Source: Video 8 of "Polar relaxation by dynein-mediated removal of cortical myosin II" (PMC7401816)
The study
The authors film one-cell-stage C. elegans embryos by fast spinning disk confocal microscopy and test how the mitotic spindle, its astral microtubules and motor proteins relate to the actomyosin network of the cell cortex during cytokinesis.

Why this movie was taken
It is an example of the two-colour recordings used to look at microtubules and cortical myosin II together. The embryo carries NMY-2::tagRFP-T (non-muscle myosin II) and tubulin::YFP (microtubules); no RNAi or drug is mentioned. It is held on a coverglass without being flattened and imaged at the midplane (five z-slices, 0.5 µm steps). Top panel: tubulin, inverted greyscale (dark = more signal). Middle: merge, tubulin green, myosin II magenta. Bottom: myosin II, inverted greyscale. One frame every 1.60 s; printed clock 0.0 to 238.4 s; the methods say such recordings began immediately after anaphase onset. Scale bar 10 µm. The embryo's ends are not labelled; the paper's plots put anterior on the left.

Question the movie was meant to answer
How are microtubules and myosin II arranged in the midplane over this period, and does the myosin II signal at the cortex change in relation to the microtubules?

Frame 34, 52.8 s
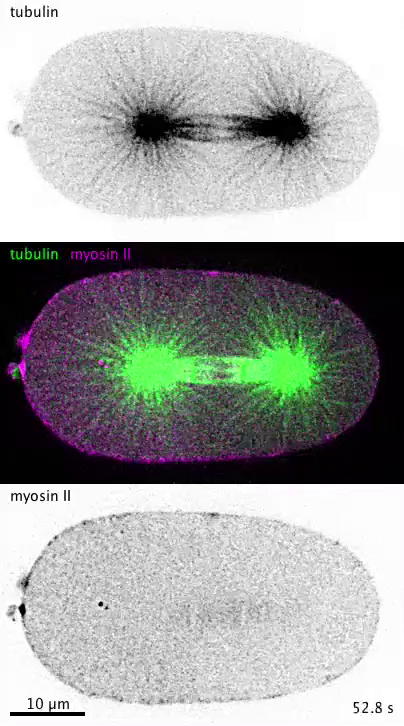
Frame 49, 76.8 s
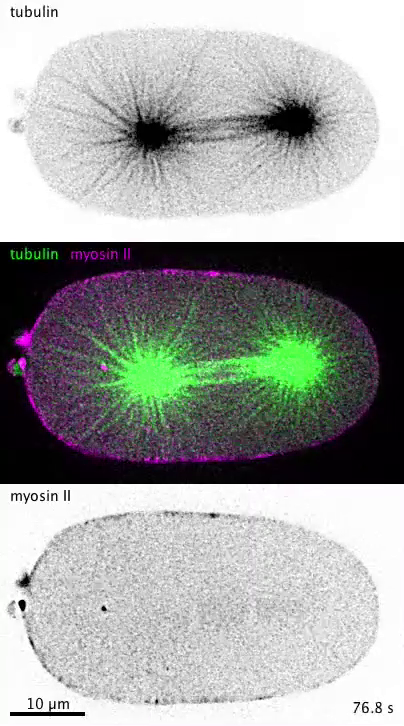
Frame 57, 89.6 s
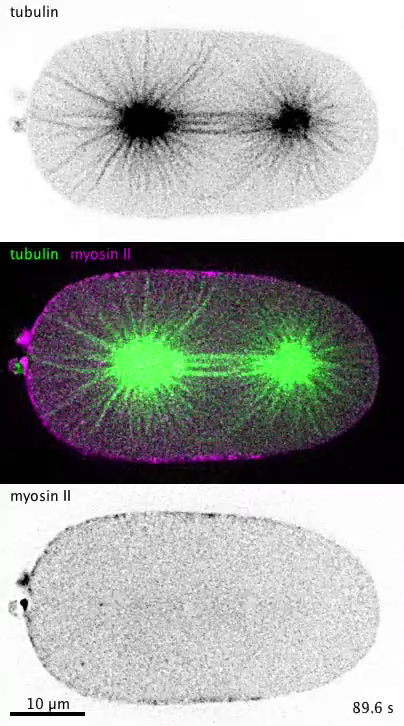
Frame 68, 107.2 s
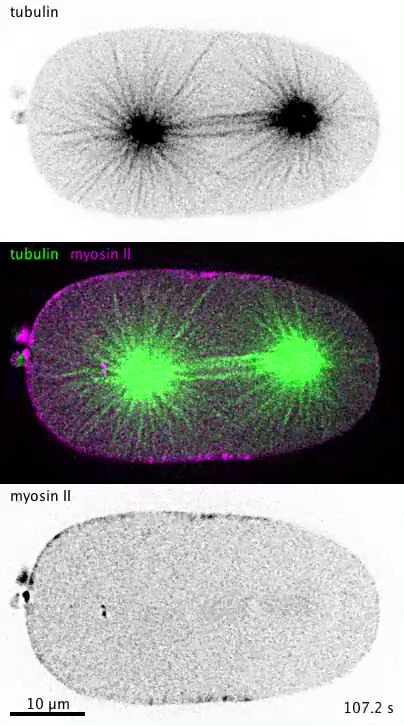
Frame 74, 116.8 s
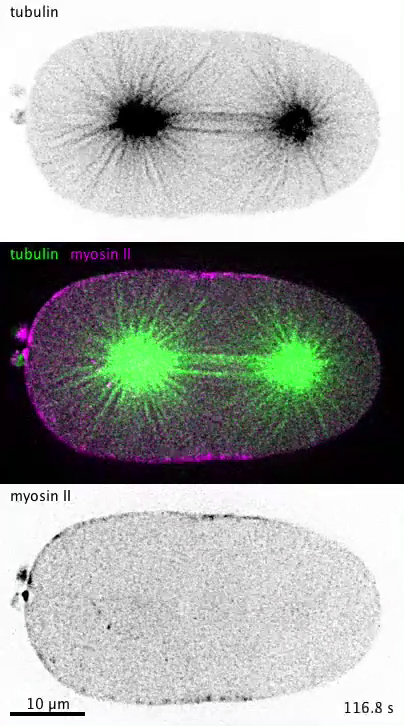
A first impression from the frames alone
NMY-2 puncta stall for tens of seconds at nearly fixed embryo positions while the anterior pole moves. In the frames, one or two puncta on the anterior side of the aster keep almost the same distance from the anterior end from about 27 to 110 s, while the anterior pole rocks and comes slightly closer. A second site, to one side of the axis, holds a punctum almost motionless from about 147 to 190 s, and that punctum fades without running in. Another punctum runs into the aster at about 185-200 s, and earlier ones ran in from the cortex. Established knowledge: cargo pulled by dynein should keep moving toward minus ends, and cargo fixed to an astral microtubule should rock with the aster. Inference: stalled puncta have disengaged from dynein and are held by something else, such as ER, yolk or a membrane tether back to the cortex, or opposing motors balance. A zone several micrometres from the centrosome where inward transport fails is not explained by the background.

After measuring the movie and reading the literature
Myosin specks pause in cytoplasm near spindle pole
In a dividing worm embryo, some specks of the motor protein myosin II stay within about a micrometre of one spot for up to 54 seconds instead of running in to the spindle pole, but they are no more still than the randomly moving specks seen before anaphase, so no special trap or tether is needed.

The main test comes first, because it went against the finding. If transport fails at a special place, myosin II particles should be stiller there than particles known to move randomly. They are not. Windows of 15 s or more within 0.7 um occur in 14 of 40 anaphase tracks (three control embryos) and in 15 of 35 pre-anaphase tracks (one embryo, V2), and their spread after 10 s is alike (p = 0.84). The pre-anaphase field is crowded, so linking errors could inflate its spread, and most tracks are short.

The long stays themselves are real. In this embryo 5 of 11 tracks have one. A pair of puncta in front of the anterior aster is present in 72 of 76 frames between 27 and 147 s, with continuous traces, although identity is uncertain during a dim spell. A second punctum stays 54 s within 0.7 um and fades. The embryo outline hardly drifts.

The first reader's description needs correction. The axial pair is not fixed while the pole rocks: it sways with it, about a frame late, at about 0.4 of its amplitude (one cluster, one embryo). That argues against a rigid anchor and against rigid attachment to the aster; drag by moving cytoplasm is an inference. The distance to the pole shrinks from 9.3 to 5.6 um mainly because the aster advances.

One punctum waits, moves about 3 um inward, then stops. This looks like pause and restart, but 1 of 28 pre-anaphase tracks moved as far in the same time. Stay-and-run tracks are 11 of 40 in anaphase and 7 of 35 before, so stop-and-go dynein transport is the likeliest reading rather than a demonstrated one. No lasting interior puncta were found in single dhc-1 and lin-5 movies, which agrees with dynein delivering particles; yet the authors saw immobile ones in 11 of 33 lin-5 embryos.

Untested: whether paused particles are on microtubules (the test failed its positive control, with two tracks below chance), where they came from, and what if anything holds them. Tether and motor-balance ideas need markers and depletions.

The source paper reports immobile anillin particles (Fig 1D) and scores only directed motion. Early endosomes in the same zygote pause often (PMC5552355). What is left as new is a measurement of stay length and weak co-rocking in one embryo. The finding is real as a description, ordinary as biology.

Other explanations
1) Pure random motion of particles not on dynein at all (about 20%): supported by the null comparison; against it, bright particles largely vanish before anaphase in V2 and no long tracks were found in V4/V5, though these are one movie each and the authors saw immobile particles in 11 of 33 lin-5(RNAi) embryos. 2) Special tether to ER, yolk or cortical membrane (about 7%): only P4 and the frame 79-91 track are unusually still; membrane tubes in PMC2924899 last 25 s at most. Needs markers, cannot be run. 3) Opposing motors in balance (about 5%): needs kinesin depletion, cannot be run. 4) Relay of different movers: rejected by full-rate kymographs. 5) Drift or fixed pattern: rejected.

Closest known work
PMC5552355 (opened, passages): RAB-5 early endosomes moving to centrosomes in the same zygote show frequent pausing, so mean speed was hard to give. Same cell and direction of transport; cargo and stage differ (before NEBD). PMC7401816 (source, opened): immobile anillin particles in controls and immobile NMY-2 particles in lin-5 RNAi. PMC2924899 (opened, passages): membrane invaginations toward centrosomes, growing and shrinking, up to 25 s. PMC10662051 and PMC9845747: abstracts only, stop-and-go cargo in general. Left as new: only the durations and the weak co-rocking of NMY-2 puncta in one control embryo.

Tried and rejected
Excess of stalls over pre-anaphase random particles: not found (14 of 40 against 15 of 35; MSD p = 0.84). Stay-and-run tracks: 11 of 40 against 7 of 35, not shown to differ. P5 restart beyond random range: 1 of 28 controls equals it. Microtubule coincidence: inconclusive, failed positive control, x registration uncertain by about 3 px. Relative MSD of the pair: too few points, non-monotonic. Relay of movers and drift: rejected. Exact following of the pole and complete independence from it: both rejected for site 1. First V2-V5 tracking included cortex and furrow and was replaced. V7 too short. Cannot be run here: ER, membrane or actin markers, full-volume tracking, kinesin depletion. The null has limits: it is one embryo, NMY-2::GFP rather than tagRFP-T, with crowded spots (15 per frame against 2) that can cause linking errors.

